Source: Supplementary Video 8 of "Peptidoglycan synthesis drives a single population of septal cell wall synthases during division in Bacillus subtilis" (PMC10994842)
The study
The authors image single molecules of PBP2B, a transpeptidase that helps build the septal cell wall, in live dividing Bacillus subtilis, and ask how its behaviour relates to cell wall synthesis and to treadmilling of the cytoskeletal protein FtsZ.

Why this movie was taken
It is one of two example videos of cells treated with 10 µM PC190723, an antibiotic that binds FtsZ and arrests its treadmilling. It shows one division septum of a cell (strain SH147: HaloTag-PBP2B, GFP-FtsZ, Δhag) held upright in an agarose micro-hole, so the septum is viewed face-on. Rich medium, 30 °C. Greyscale signal is HaloTag-PBP2B, sparsely labelled with JFX554 dye (250 pM) so that single molecules can be seen; most PBP2B is unlabelled. GFP-FtsZ, used to find the septum, does not appear to be shown. Single panel; ring-HiLO illumination, 561 nm laser, 500 ms exposure, one frame per second. The printed clock runs from 00:00 to 02:28 (min:s). Scale bar 1 µm.

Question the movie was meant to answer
How do labelled PBP2B molecules at the septum behave over time when FtsZ treadmilling is arrested?

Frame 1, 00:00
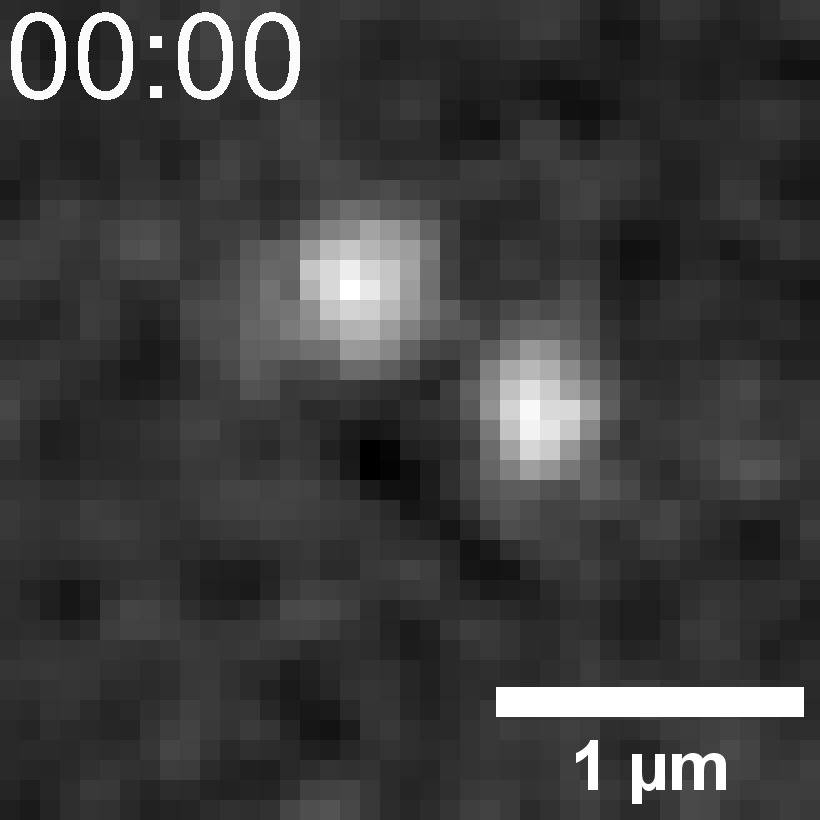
The system is the division septum of *B. subtilis*, a disc of new peptidoglycan that grows inward from the side wall and splits the cell in two. PBP2B sits in the membrane at its leading edge, with its transpeptidase domain outside the membrane, crosslinking glycan strands that its partner FtsW is thought to polymerise. On the cytoplasmic side, FtsZ filaments normally treadmill around the ring, adding subunits at one end and losing them at the other, and help organise the synthesis machinery. PC190723 stabilises these filaments and stops treadmilling. That sets up the test: PBP2B carried by FtsZ dynamics should stall, whereas PBP2B driven by wall synthesis should keep moving around the septum.

At the start, two labelled PBP2B sources, each probably one molecule or very few, lie about 0.7 µm apart, a spacing that fits two sites on one septal ring, although the ring itself is not visible. Each stays compact through a 500 ms exposure, so these enzymes are probably held in septal complexes; freely diffusing membrane protein would blur. A fainter shoulder beside one of them may be another PBP2B, perhaps out of focus or mobile. The dark stretches between them say nothing about enzyme density, because most PBP2B is unlabelled. One frame cannot yet separate stalled from slowly moving molecules.

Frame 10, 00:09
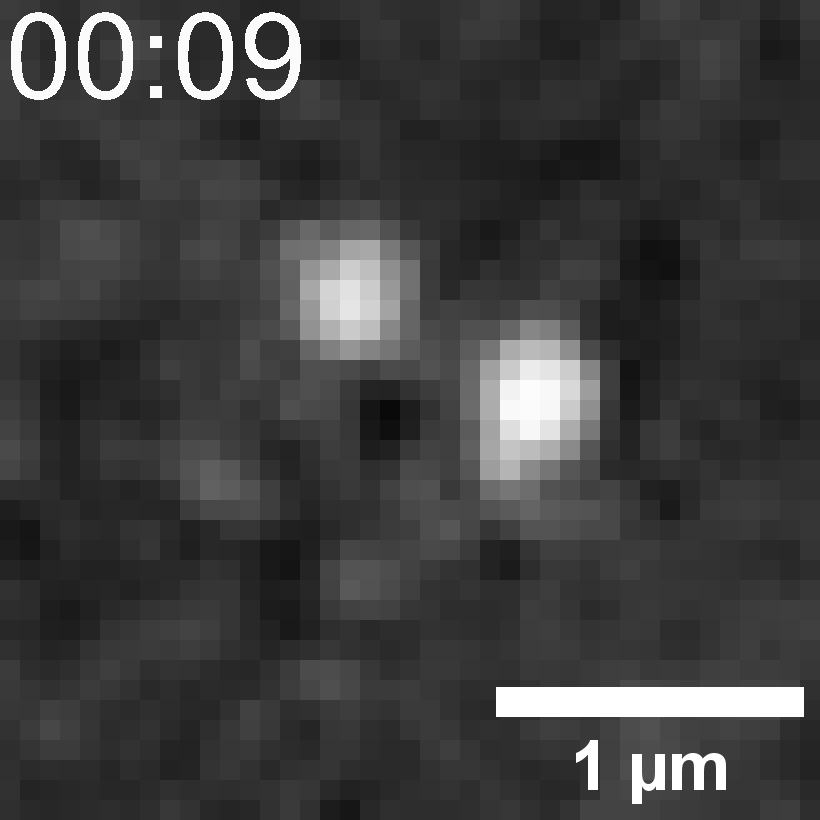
Both labelled PBP2B sources stay bound at their septal sites through these nine seconds, with no sustained travel by either. Each ends within about 50 nm of where it began, less than one camera pixel and close to its frame-to-frame jitter. In other bacteria, septal enzymes driven by wall synthesis move at about 9 nm per second in *E. coli* (PMC9525312) and 15 to 16 nm per second in *S. aureus* at 37 °C (PMC10994846), while FtsZ in mature *B. subtilis* rings treadmills at about 27 nm per second (PMC8079713). Even the slowest would give about 80 nm, so these molecules are probably paused or very slow, though nine seconds is short for excluding slow motion. That fits loss of an FtsZ-driven push, but equally an enzyme held in a complex that is not polymerising wall, so neither driver is excluded.

The faint shoulder beside one source varies and is gone by 00:09, and a weak arc near the other around 00:03 to 00:04 does not last. These may be PBP2B molecules diffusing in the membrane, blurred by the exposure, but the signal is near background.

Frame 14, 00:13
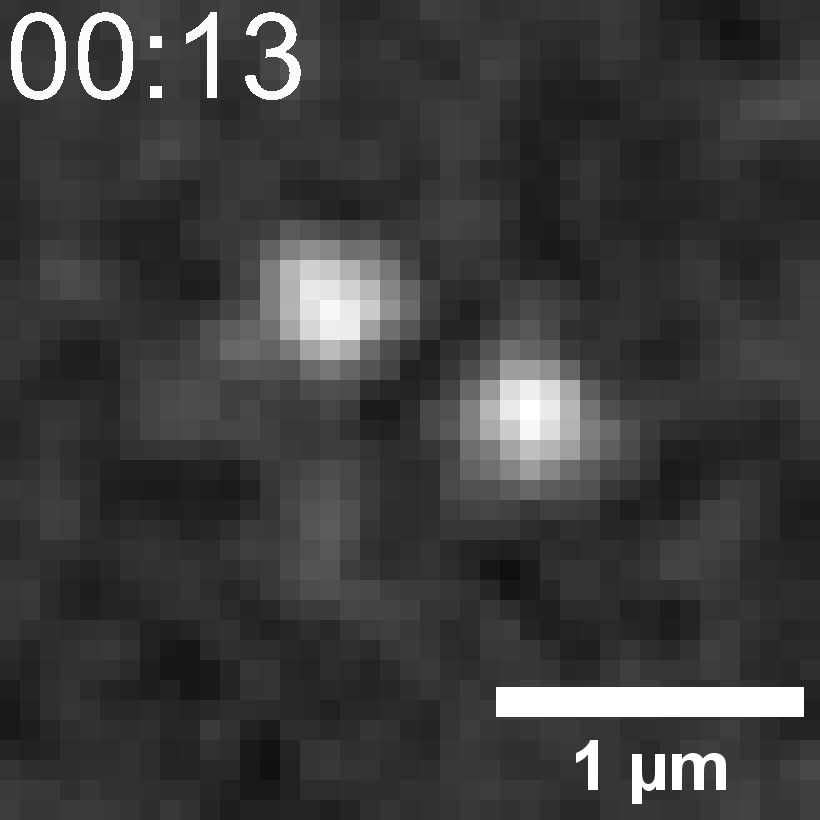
Both PBP2B sources remain held at the septum with no clear directed run. Each shifts by only about 50 to 75 nm in four seconds, roughly one camera pixel. Taken literally, that would match slow movement at 10 to 20 nm per second, but the shifts are close to the jitter and partly share a direction. Slight drift of the cell could therefore explain much of them, and their spacing stays near 0.7 µm. The tentative reading of paused or very slow enzymes still stands, and needs a longer track.

The source on one side broadens around 00:11 to 00:12 and the other dims at 00:12, yet both are compact and bright again by 00:13. Such recovery argues against bleaching or lasting release of PBP2B; dye flicker, small local movement or a brief focus change is more likely. The weak haze nearby could be mobile enzyme, but does not form a track.

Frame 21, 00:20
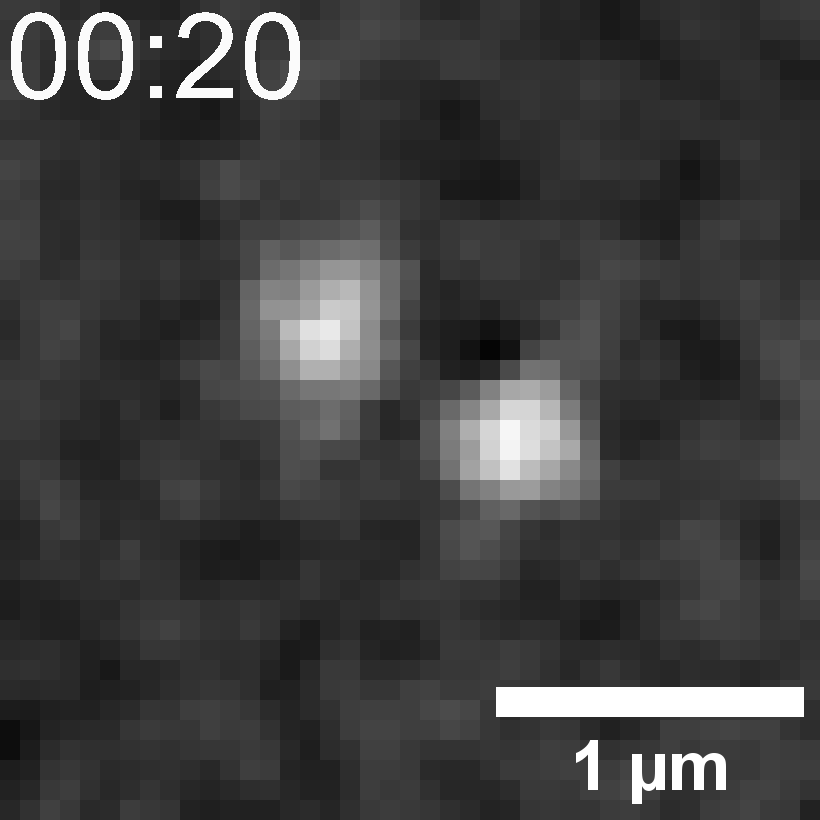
Both PBP2B sources creep gradually in the same direction over these seven seconds, by about 60 to 80 nm each, or roughly 10 nm per second. Neither jumps or reverses clearly, so the "paused" reading is weaker than before. This rate resembles the 9 nm per second of septal synthases engaged in wall synthesis in *E. coli* (PMC9525312), where new strands entering the wall are thought to carry the enzyme along the septum. In *B. subtilis* earlier work instead tied PBP2B movement to FtsZ treadmilling, so the rate alone does not name the driver.

The shared motion has two explanations. The spacing stays near 0.75 µm, so the whole cell could be drifting. However, the shift runs across the line joining the two sources. If they lie on opposite sides of the septal ring, that is roughly along its edge, and two enzymes travelling in opposite senses would look the same. On such a ring, continued synthesis should bend the paths, whereas drift would keep them parallel.

Both sources remain compact and bright, so PBP2B probably stays engaged in septal complexes. The faint extensions beside them do not persist.

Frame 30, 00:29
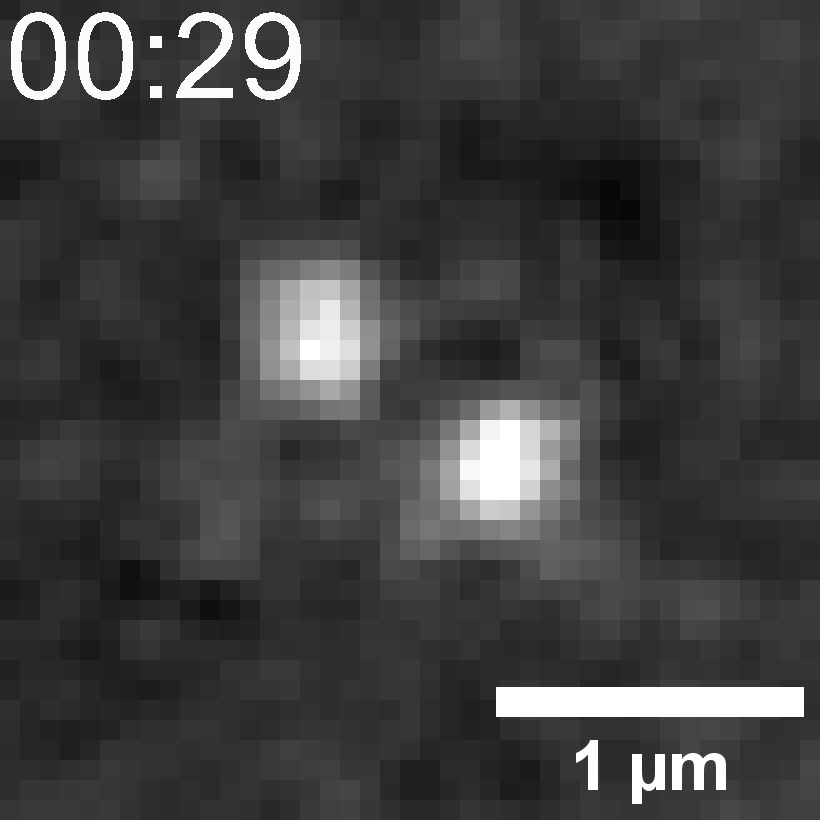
One PBP2B now advances while the other holds, so at least part of the motion may belong to an enzyme travelling along the septum with FtsZ treadmilling arrested. The advancing molecule moves about 80 to 100 nm in nine seconds, roughly 10 nm per second, in gradual steps, mostly after 00:24. The other shifts no more than about 50 nm, close to its jitter, and may be paused.

Drift of the whole cell should carry both alike at each moment, which this unequal timing argues against. Yet the molecule now holding had led slightly before 00:20, and the advancing one has only caught up: by 00:29 both lie about 0.2 µm from their 00:00 sites, in nearly the same direction, with spacing still near 0.73 µm. Drift, perhaps with slight rotation or tilt, therefore remains a good explanation of the net motion. Slow, steady progress across the line joining the two is also what insertion of new wall strands on opposite sides of a ring would produce, but the two enzymes would then be circulating in opposite senses.

The advancing source also brightens somewhat; better focus or dye fluctuation could explain this, so it need not mean another PBP2B joined. The faint surrounding haze forms no track.

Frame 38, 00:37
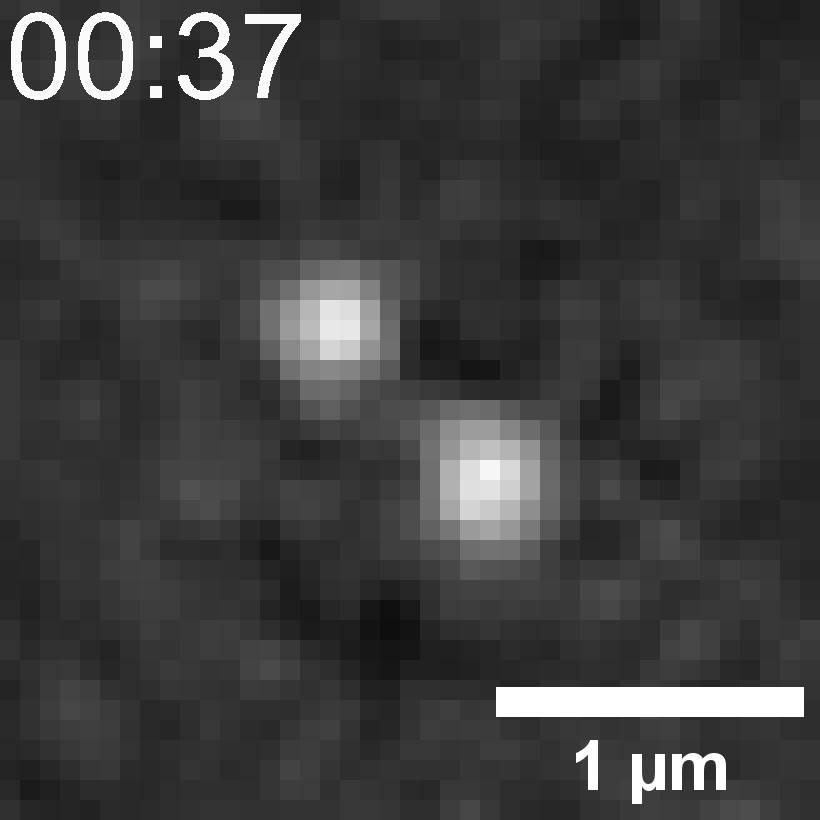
Both PBP2B molecules probably creep along the septum in the same rotational sense, so a stalled state fits less well. Over eight seconds each moves about 50 to 65 nm, roughly 6 to 10 nm per second, including the source that had seemed paused at 00:29. That molecule now heads back, nearly opposite to its shift before 00:29: either it has reversed along the ring, or an earlier drift of the cell has ended. Much of the movement occurs between 00:30 and 00:34, and the last seconds add little. These steps are only about one camera pixel, so the speeds are approximate.

The two now shift in nearly opposite directions while staying about 0.7 µm apart, and the line joining them turns by about 10°. Uniform cell drift cannot do that. Two enzymes circulating on opposite sides of one ring could, powered by wall synthesis without FtsZ treadmilling. Slight rotation of the whole cell would look the same, however, so a change in one track alone would be more telling.

One source dims around 00:33 and the other by 00:37, but neither disappears, so both enzymes probably remain engaged.

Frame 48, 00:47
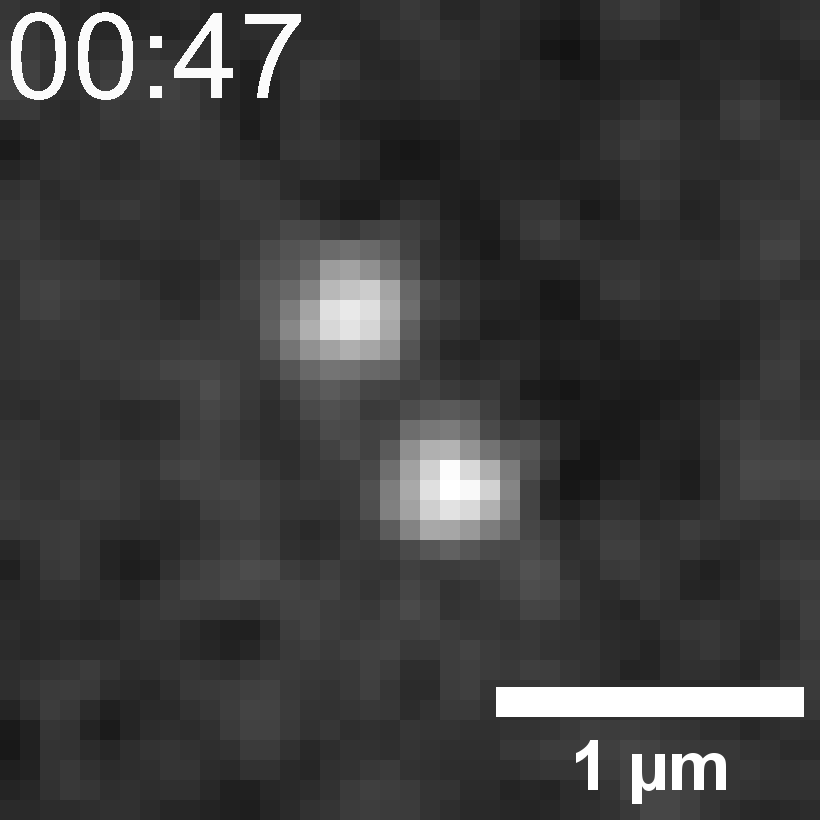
One PBP2B now makes the clearest run so far, so the enzyme is probably still moving along the septum with FtsZ treadmilling arrested. The molecule nearer the scale bar shifts steadily by about 120 to 130 nm in ten seconds, roughly 12 nm per second and about two camera pixels. Its partner barely moves until about 00:42, then shifts about 60 nm.

This difference in timing and distance is hard to explain by drift or simple rotation of the whole cell about its centre; a combination of the two, or tilt, remains possible. Both shifts keep the same rotational sense as before, and the line joining the molecules turns about another 15°. Spacing falls slightly, to about 0.65 µm, as expected if they circulate independently around one ring, though the path is too short to establish curvature.

The slow, gradual advance fits an enzyme carried by wall synthesis. The partner's brief elongation around 00:39 to 00:40 resolves without a second track, and both enzymes remain compact, so probably engaged.

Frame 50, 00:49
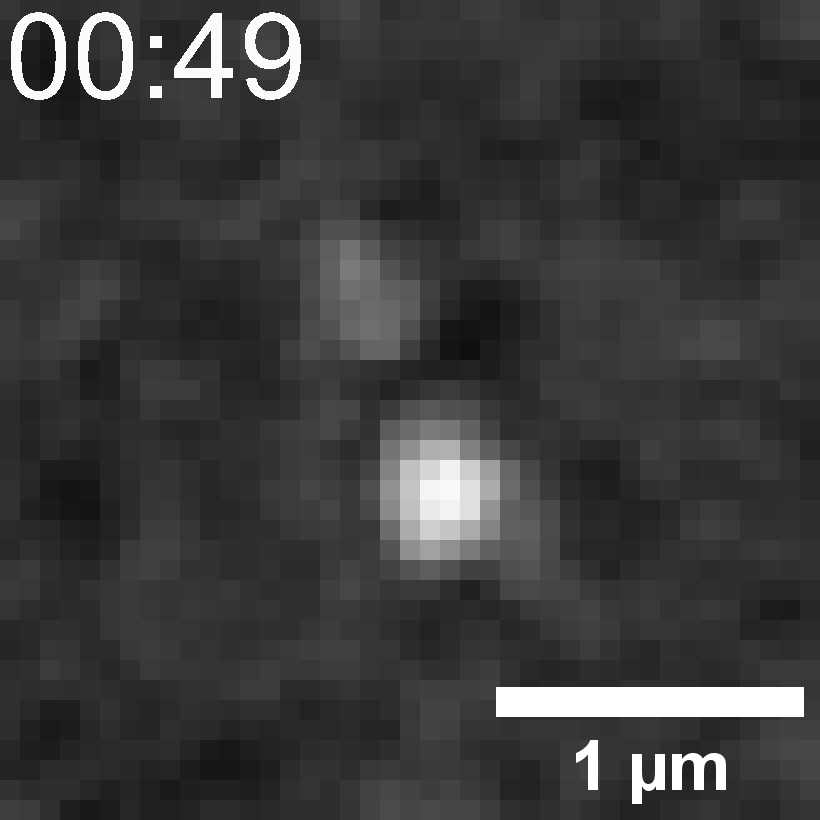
One labelled PBP2B may be about to drop out of view, either because its dye is failing or because the enzyme is losing its hold on the septum. The molecule farther from the scale bar is already weaker and elongated at 00:48, and by 00:49 it keeps only a small part of its signal, still at its septal site. A dye that bleached partway through the 500 ms exposure would leave this kind of weak spot. Loss of one of two unresolved dyes, blinking, defocus or the onset of diffusion could do so too. Its recovery after the milder dimming at 00:12 means release cannot be called yet.

The other PBP2B stays bright and compact, so a general loss of focus is unlikely and this enzyme probably remains engaged. It shifts about 40 nm in its earlier direction, which is within jitter. A faint extension on its outer side lasts through both new frames and could be a second, mobile PBP2B, but it is too weak to track.

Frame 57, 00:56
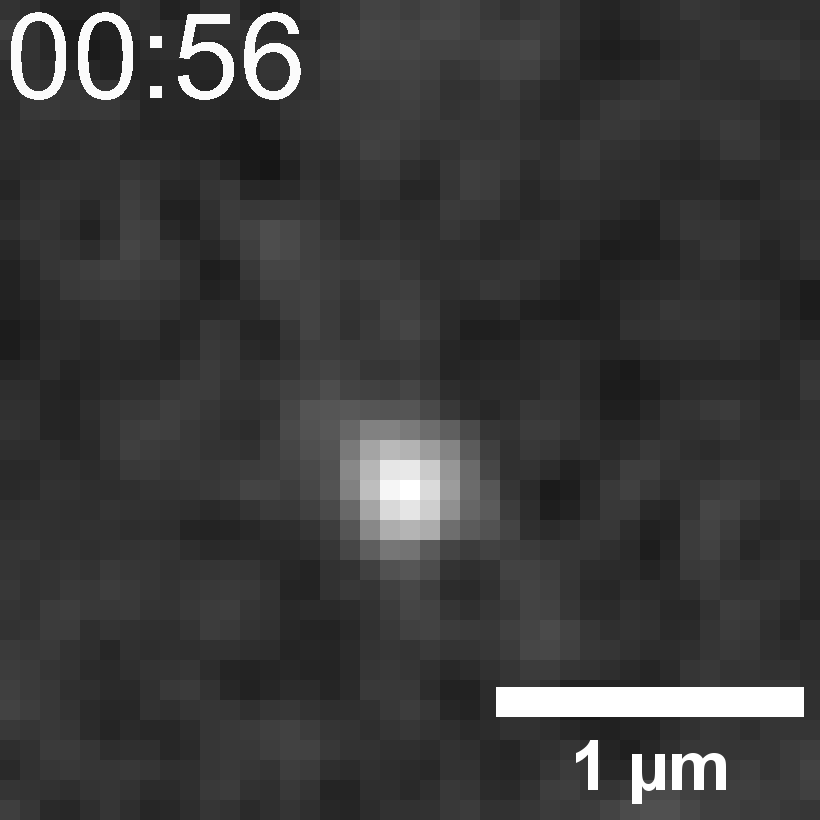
The remaining labelled PBP2B probably keeps travelling along the septum with FtsZ treadmilling arrested, in what is now its fastest sustained run. The molecule nearer the scale bar moves about 130 nm in seven seconds, roughly 18 nm per second, in gradual steps without a clear reversal. This is close to the 15 to 16 nm per second of the septal synthase in *S. aureus* at 37 °C, which moves without FtsZ treadmilling (PMC10994846), and fits an enzyme carried by strand insertion. Its path now bends: its heading has swung by roughly 50° since the eight seconds after 00:29, and a curve describes the track better than a straight line, as expected for travel round the edge of a ring. Steady drift of the cell would keep the path straight, although with the partner gone there is no second reference against a changing drift.

The partner is lost at 00:50 and has not recovered by 00:56. Such an abrupt loss, with no track leaving the site, is most simply dye bleaching; release into fast diffusion would look similar, so its bound lifetime stays unknown.

The survivor broadens and dims at 00:51 to 00:52, then becomes compact again, so it probably stayed engaged.

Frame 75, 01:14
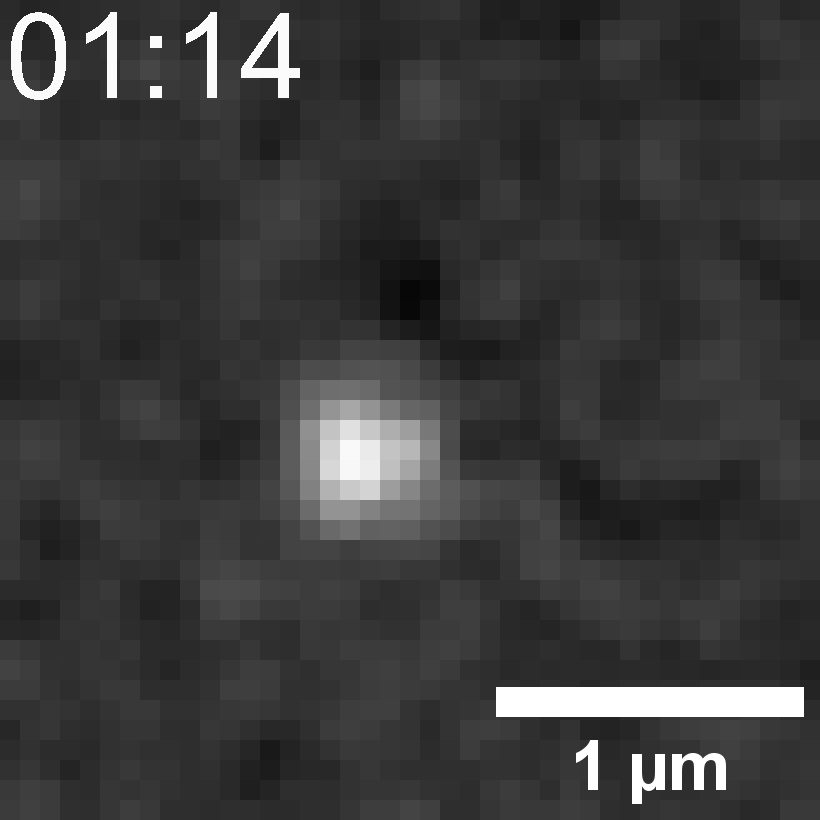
The surviving PBP2B probably pauses at its septal site and then resumes slow travel round the ring, with FtsZ treadmilling still arrested. From 00:56 to 01:05 it makes no net progress, staying within about 50 nm, close to its jitter. By 01:14 it has moved about 145 nm in gradual steps without a clear reversal, roughly 15 nm per second, close to its run before 00:56. Such stop-and-go motion fits an enzyme whose synthesis complex inserts wall strands in bouts. The cause of the pause is a guess: perhaps a wait for precursor, or a strand ending and a new one starting.

The path is now clearly curved. Its heading has turned by about 85° since the eight seconds after 00:29, always the same way, along an arc of roughly 0.3 to 0.35 µm radius, about the size expected for the leading edge of a partly closed septum. Steady cell drift cannot bend a path like this, though a slow change in cell tilt or position cannot be fully excluded without a second reference.

The molecule stays compact enough to remain engaged; its lopsided shape at 01:14 is too brief to interpret. The lost partner is still absent, making a short blink less likely.

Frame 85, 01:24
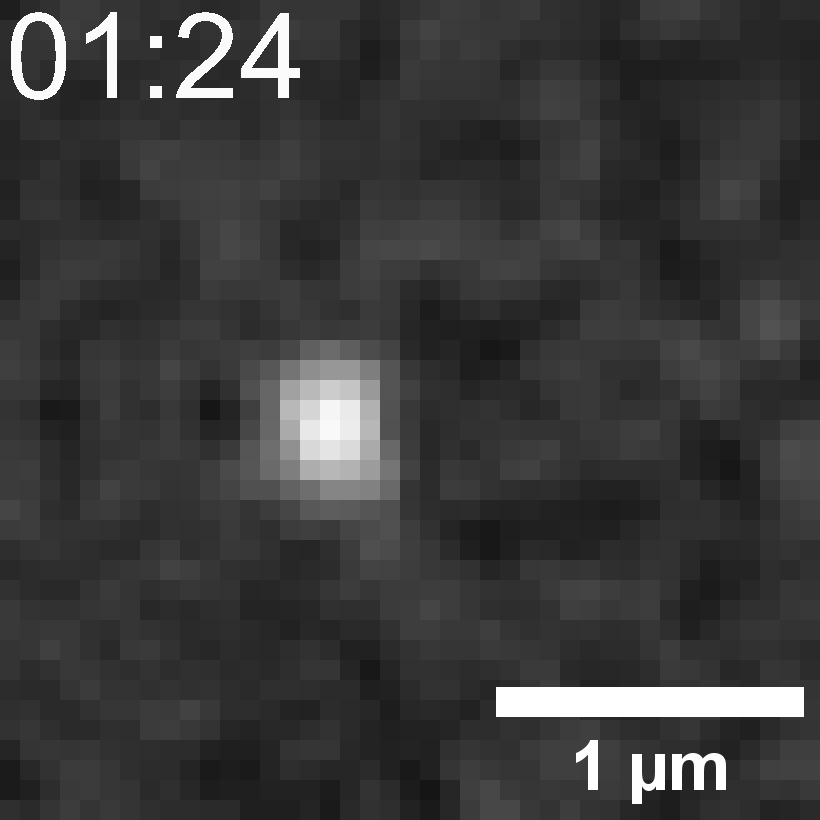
The surviving PBP2B probably continues to travel along the septum with FtsZ treadmilling still arrested. It ends about 145 nm from its 01:14 position, an average of roughly 15 nm per second, close to its last run and to the speed of a treadmilling-independent septal synthase in *S. aureus* at 37 °C (PMC10994846). Progress is uneven: the enzyme hardly moves until 01:16, creeps forward to 01:19, stalls until 01:21, then covers most of the remaining distance by 01:24. The stall and the late spurt are too short to count as real changes in speed.

An advance that resumes after a pause and lasts this long fits an enzyme carried by strand insertion rather than by FtsZ. This segment is nearly straight on its own, but it extends the arc the molecule has followed since 00:29, so travel round the septal edge is favoured over steady drift. With the partner still missing, some movement of the cell cannot be excluded.

The molecule is compact again after its lopsided shape at 01:14, so it probably remains engaged, with no sign that a second PBP2B joined.

